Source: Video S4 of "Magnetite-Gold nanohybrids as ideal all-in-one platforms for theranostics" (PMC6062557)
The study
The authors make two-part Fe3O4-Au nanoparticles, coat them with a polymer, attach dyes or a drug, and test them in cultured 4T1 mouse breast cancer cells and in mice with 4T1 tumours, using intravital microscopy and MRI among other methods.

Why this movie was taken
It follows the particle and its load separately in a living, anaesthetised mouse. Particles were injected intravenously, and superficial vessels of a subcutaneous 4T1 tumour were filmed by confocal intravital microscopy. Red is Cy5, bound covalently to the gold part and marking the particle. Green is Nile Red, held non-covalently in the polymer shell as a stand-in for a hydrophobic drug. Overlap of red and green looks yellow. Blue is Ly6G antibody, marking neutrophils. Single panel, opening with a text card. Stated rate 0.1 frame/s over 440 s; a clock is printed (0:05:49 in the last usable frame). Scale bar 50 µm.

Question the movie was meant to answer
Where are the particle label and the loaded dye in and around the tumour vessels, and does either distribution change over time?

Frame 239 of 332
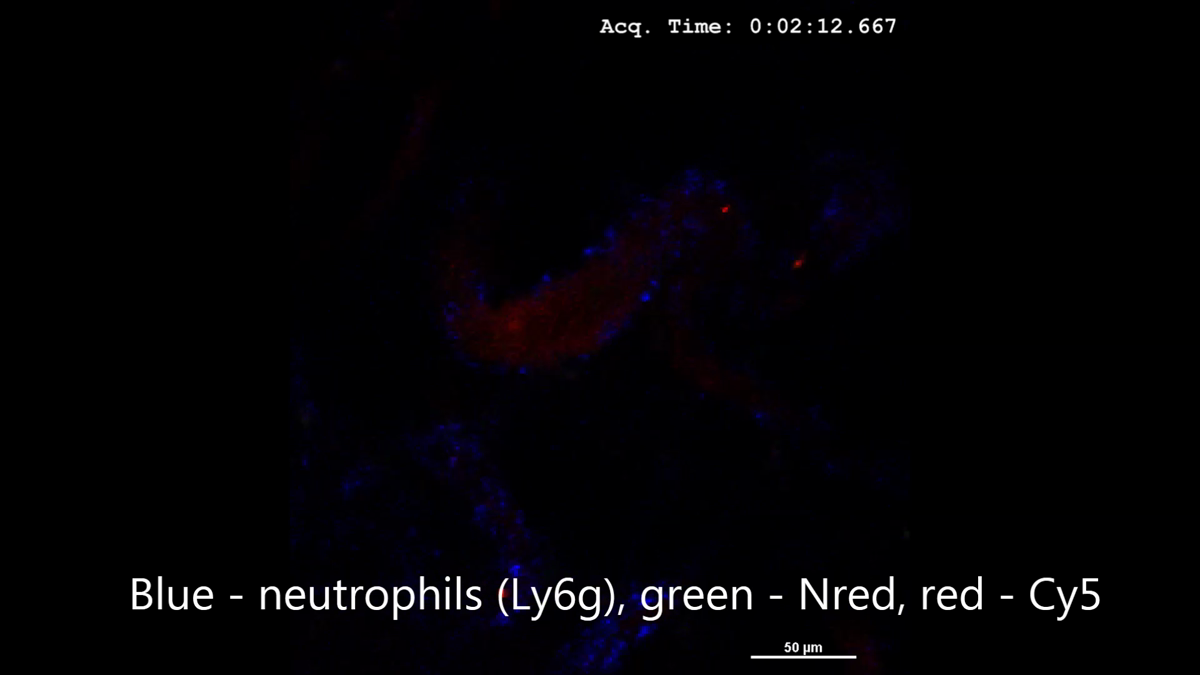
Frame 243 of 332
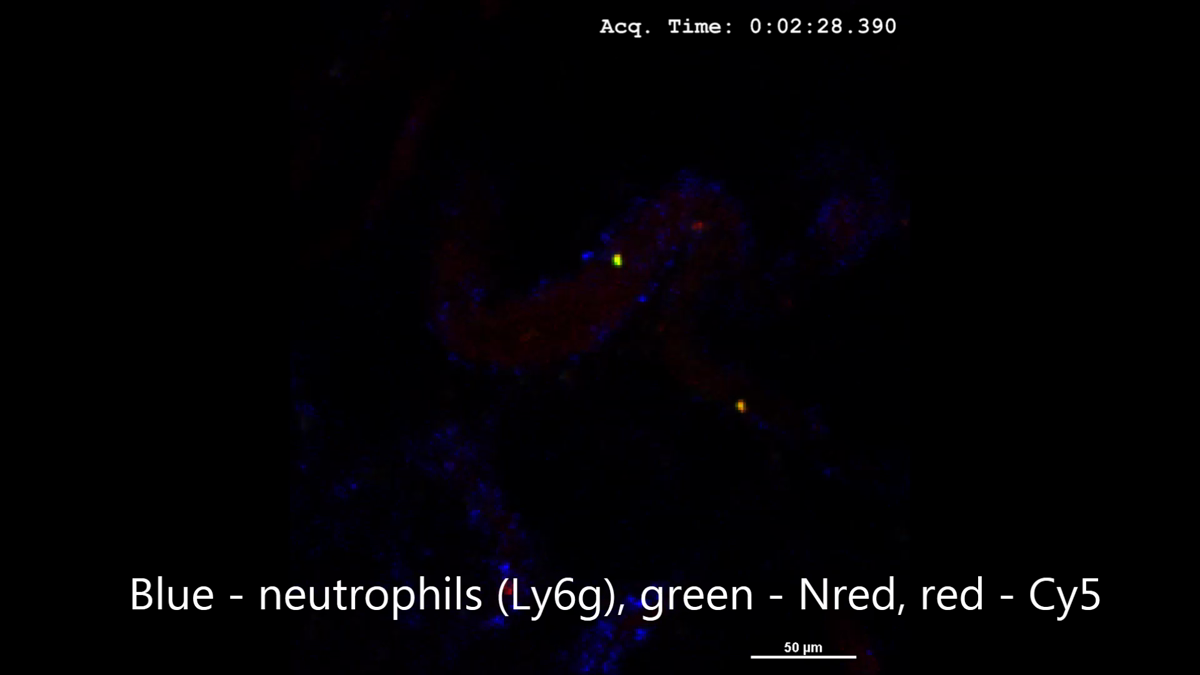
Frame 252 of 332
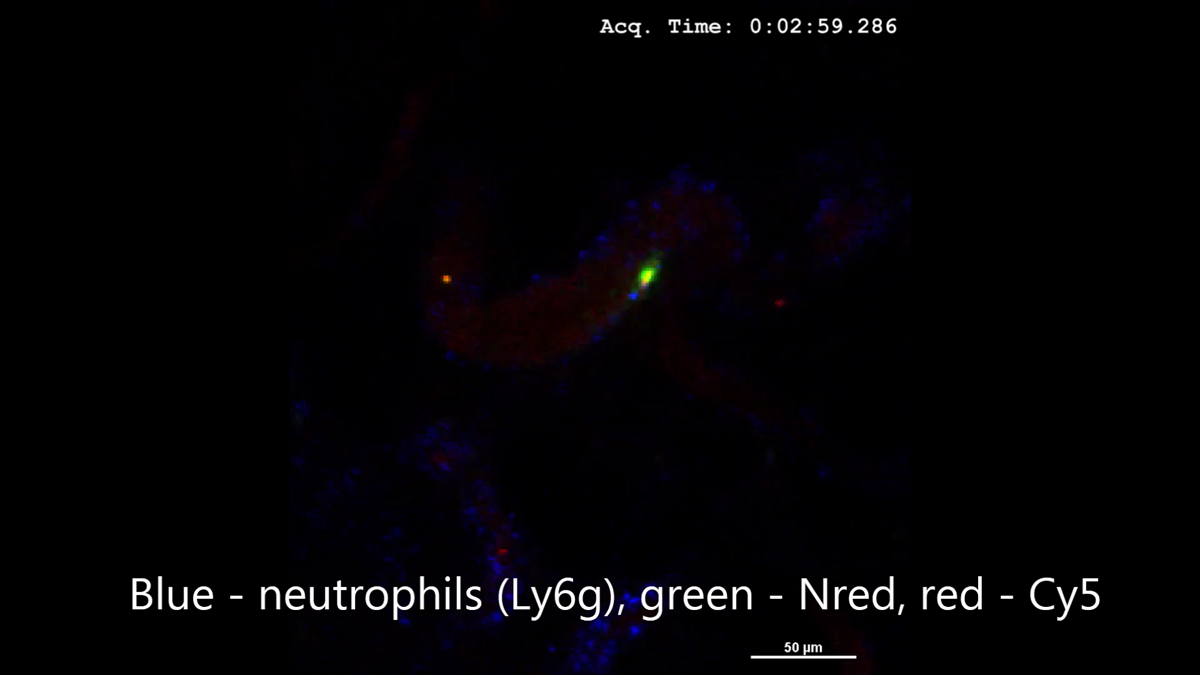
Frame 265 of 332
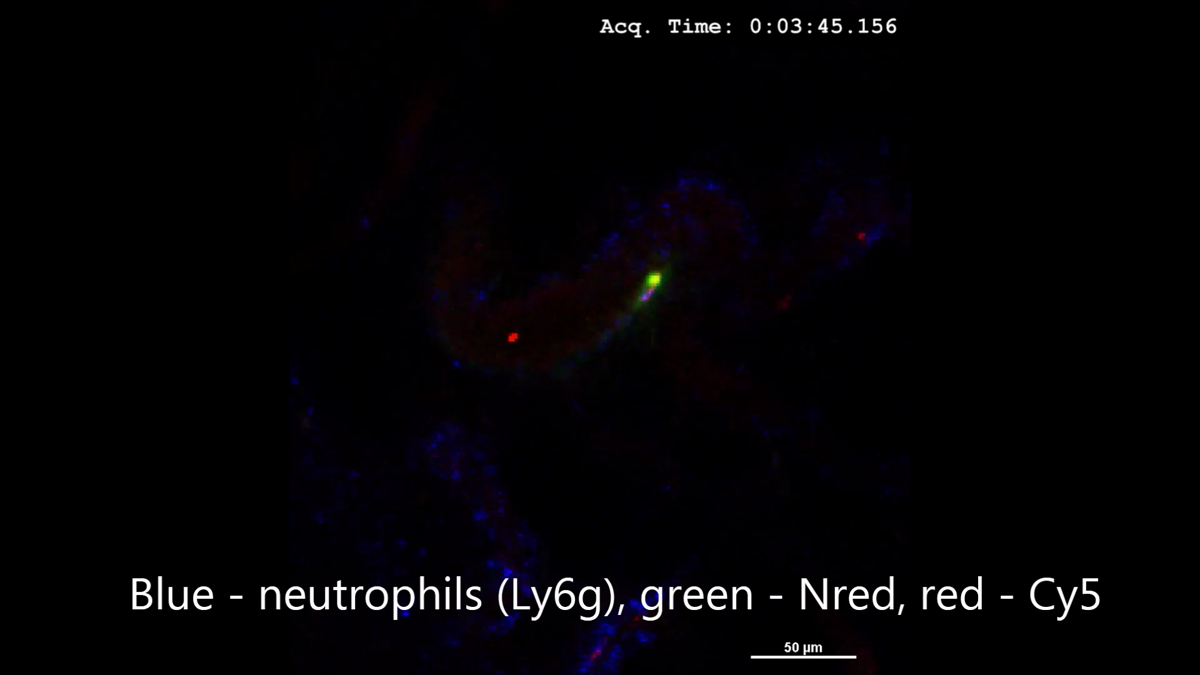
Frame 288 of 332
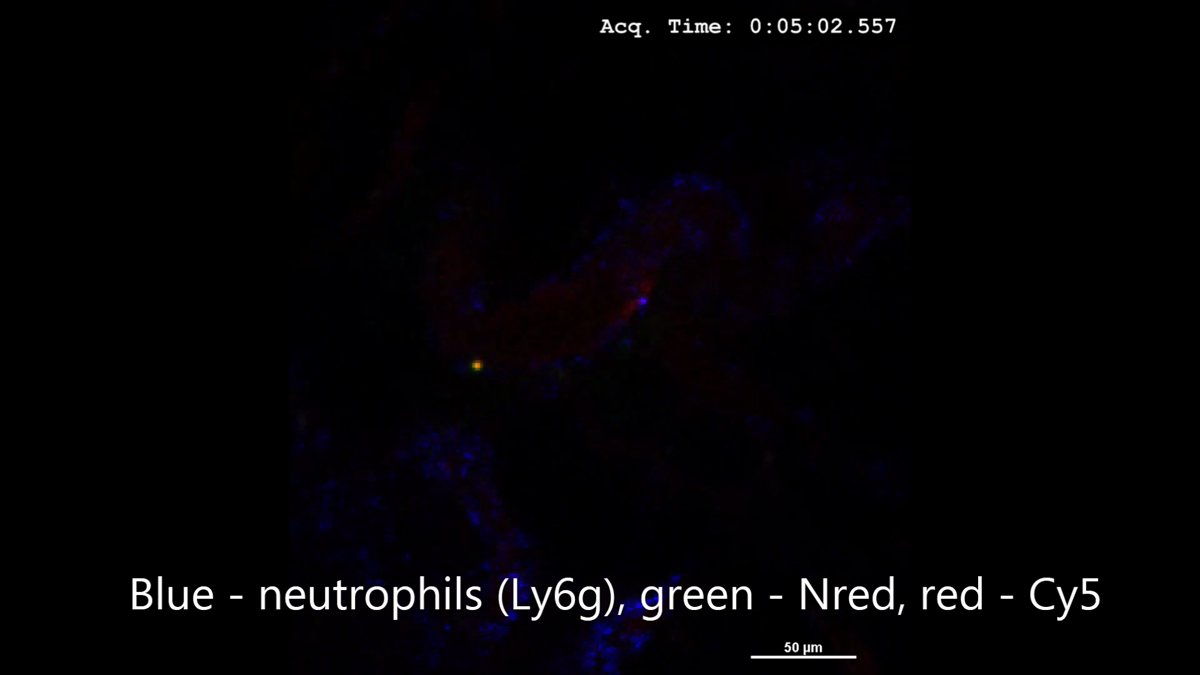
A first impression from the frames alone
Nile Red streams one way along the wall while the Cy5 core stays compact. Seen: from 2:59 the deposit has a compact two-dye core. By 3:15 Nile Red without matching Cy5 extends along the wall much farther on one side than the other (notes: about 65-70 versus under 20 µm), and a weaker trail is still present at 4:16. Inference: a wall-held aggregate is unloading its hydrophobic load, and near-wall plasma flow carries it and deposits it on downstream endothelium. The dose footprint would then follow flow rather than spread as a sphere around the particle. The persistence and asymmetry are hard to explain by blur, and membrane diffusion alone is probably too slow. Against a pure plasma plume, the trail lasts over a minute, so the wall probably retains some dye.

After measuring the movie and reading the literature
Dye leaves a stuck particle clump one way
When one clump of dye-loaded nanoparticles stuck to the wall of a tumour blood vessel in a mouse, the loosely held dye spread along the wall mainly in one direction, which is probably but not provably downstream.

A clump of particles lodges on a tumour vessel wall between 164 and 179 s. It carries Cy5, fixed to the particle, and Nile Red, held loosely as a stand-in for a drug. Does Nile Red then run along the wall one way while the particle label stays put?

What decides the mechanism could not be tested: plasma flow was not measured, there is no Nile Red-only channel control, and there is no endothelial marker. There is one well-sampled event in one mouse.

The one-sided trail is seen in 7 of 7 scans. Nile Red falls off with a length of 17-23 um on one side and 4-9 um on the other, although the short-side line partly follows the vessel edge. It is not glare: another two-dye clump on the same wall falls to background within 5-7 um. The separation from Cy5 is less clean than first described. At 225-256 s (3 of 7 scans) there is no matching red beyond 25 um, but at 179-210 s red rises with green at 25-35 um, and at 271 s the deposit breaks into two-dye beads reaching 30 um.

The best explanation is release into near-wall plasma, about 65%. The vessel interior on the trail side also gains green; nearer the deposit it clears while the wall band stays green. By 287 s the deposit has lost green but kept red while the neighbouring clump keeps both, so dye loss is likelier than bleaching. The beads, and a second clump assumed to be one object, shift in the trail's direction.

Several measurements weaken it. The opposite limb rises to 1.20-1.29, about half the trail-side limb's 2.52, and the far right rises too. The trail-side limb stays green after the deposit has emptied. The far trail grew over the first 30 s. Tissue beneath brightens from 0.08 to 1.89, but red there also doubles. Shed fragments are therefore a serious rival, about 20%.

Of three wall-held two-dye objects in this movie, two show a one-sided streak and one shows none. The second streak, at 318 s in another vessel, lasts one scan, and its flow direction is unknown. No wall-held clump was seen in Video S3, and Video S2 has no Nile Red, so repetition elsewhere is untestable.

The paper reports Nile Red release and diffusion into tissue, and Fig. 7b shows this deposit dimly; it gives no direction, luminal part or length. The nearest other paper, PMC8399891, shows loaded dye leaving a covalently labelled carrier in vivo. What is left as new is the one-sided shape in one event: a modest new case of expected transport.

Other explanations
1. Shed particle fragments carrying both dyes: about 20%. For: red rises with green in 3 of 7 scans at 25-35 um and in all seven within 25 um; two-dye beads at 271 s. Against: no matching red beyond 25 um in 3 of 7 scans. Early red could instead be Nile Red bleed-through, for which there is no control.
2. Dye spreading through one long endothelial cell or an adherent neutrophil: about 9%. For: a blue spot about 10 um along; the second streak (16-25 um) is cell-sized. Against: main signal goes past 50 um and into the lumen; blue was there before and does not lengthen with green.
3. Flow in perivascular space or tissue: about 4%. For: late signal is outside the lumen. Against: early signal is also luminal.
4. Blur, saturation, scan smear or compression: about 2%. Against: compact bright spots in S4 and S3; the tail follows the curved wall in seven scans. For the single-scan second streak, motion during the scan is not excluded.

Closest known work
Nearest: PMC6062557 (source, opened): the same event, as release and diffusion into tissue, without direction or profile.
Nearest elsewhere: PMC8399891 (opened, passages): in rat retina covalent Cy5.5 stays with vessels while loaded coumarin 6 leaks to tissue; the authors discuss 'kiss-and-run' delivery. Same carrier/dye separation in vivo; no single-aggregate trail or direction in the passages read.
PMC4355425 (opened, passages): Nile Red passes from polymer particles to cultured cells mainly by contact; no flow.
PMC8319190 (opened, passages): triggered release from circulating liposomes in tumours with a modelled gradient along microvessels; source is not wall-held.
PMC10674452 (opened, passages): same 4T1 intravital approach, particle clusters along vessel walls, no cargo dye.
Left as new: the one-sided along-wall shape and length from one wall-held aggregate. PMC10887035, PMC6431439 and PMC4968657 were search hits only.

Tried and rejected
Blur and saturation: rejected for the main trail. Bleed-through with blue: no rise of blue along the trail. Bleaching: unlikely, from the neighbouring aggregate. Repeated frames: frames 239/241 and 270/271 share a clock time and were treated as one scan. Drift up to 8 px corrected; residual error of a few um is possible near 95 um. Flow from dye arrival or moving spots: not possible at this sampling. The first second-event profile missed it because the window ended at x=340; redone in a check. S3 rings at 311, 341 and 423 were contaminated. Advection fit not tried: compressed display data, no velocity. Nile Red bleed into Cy5: not testable here.

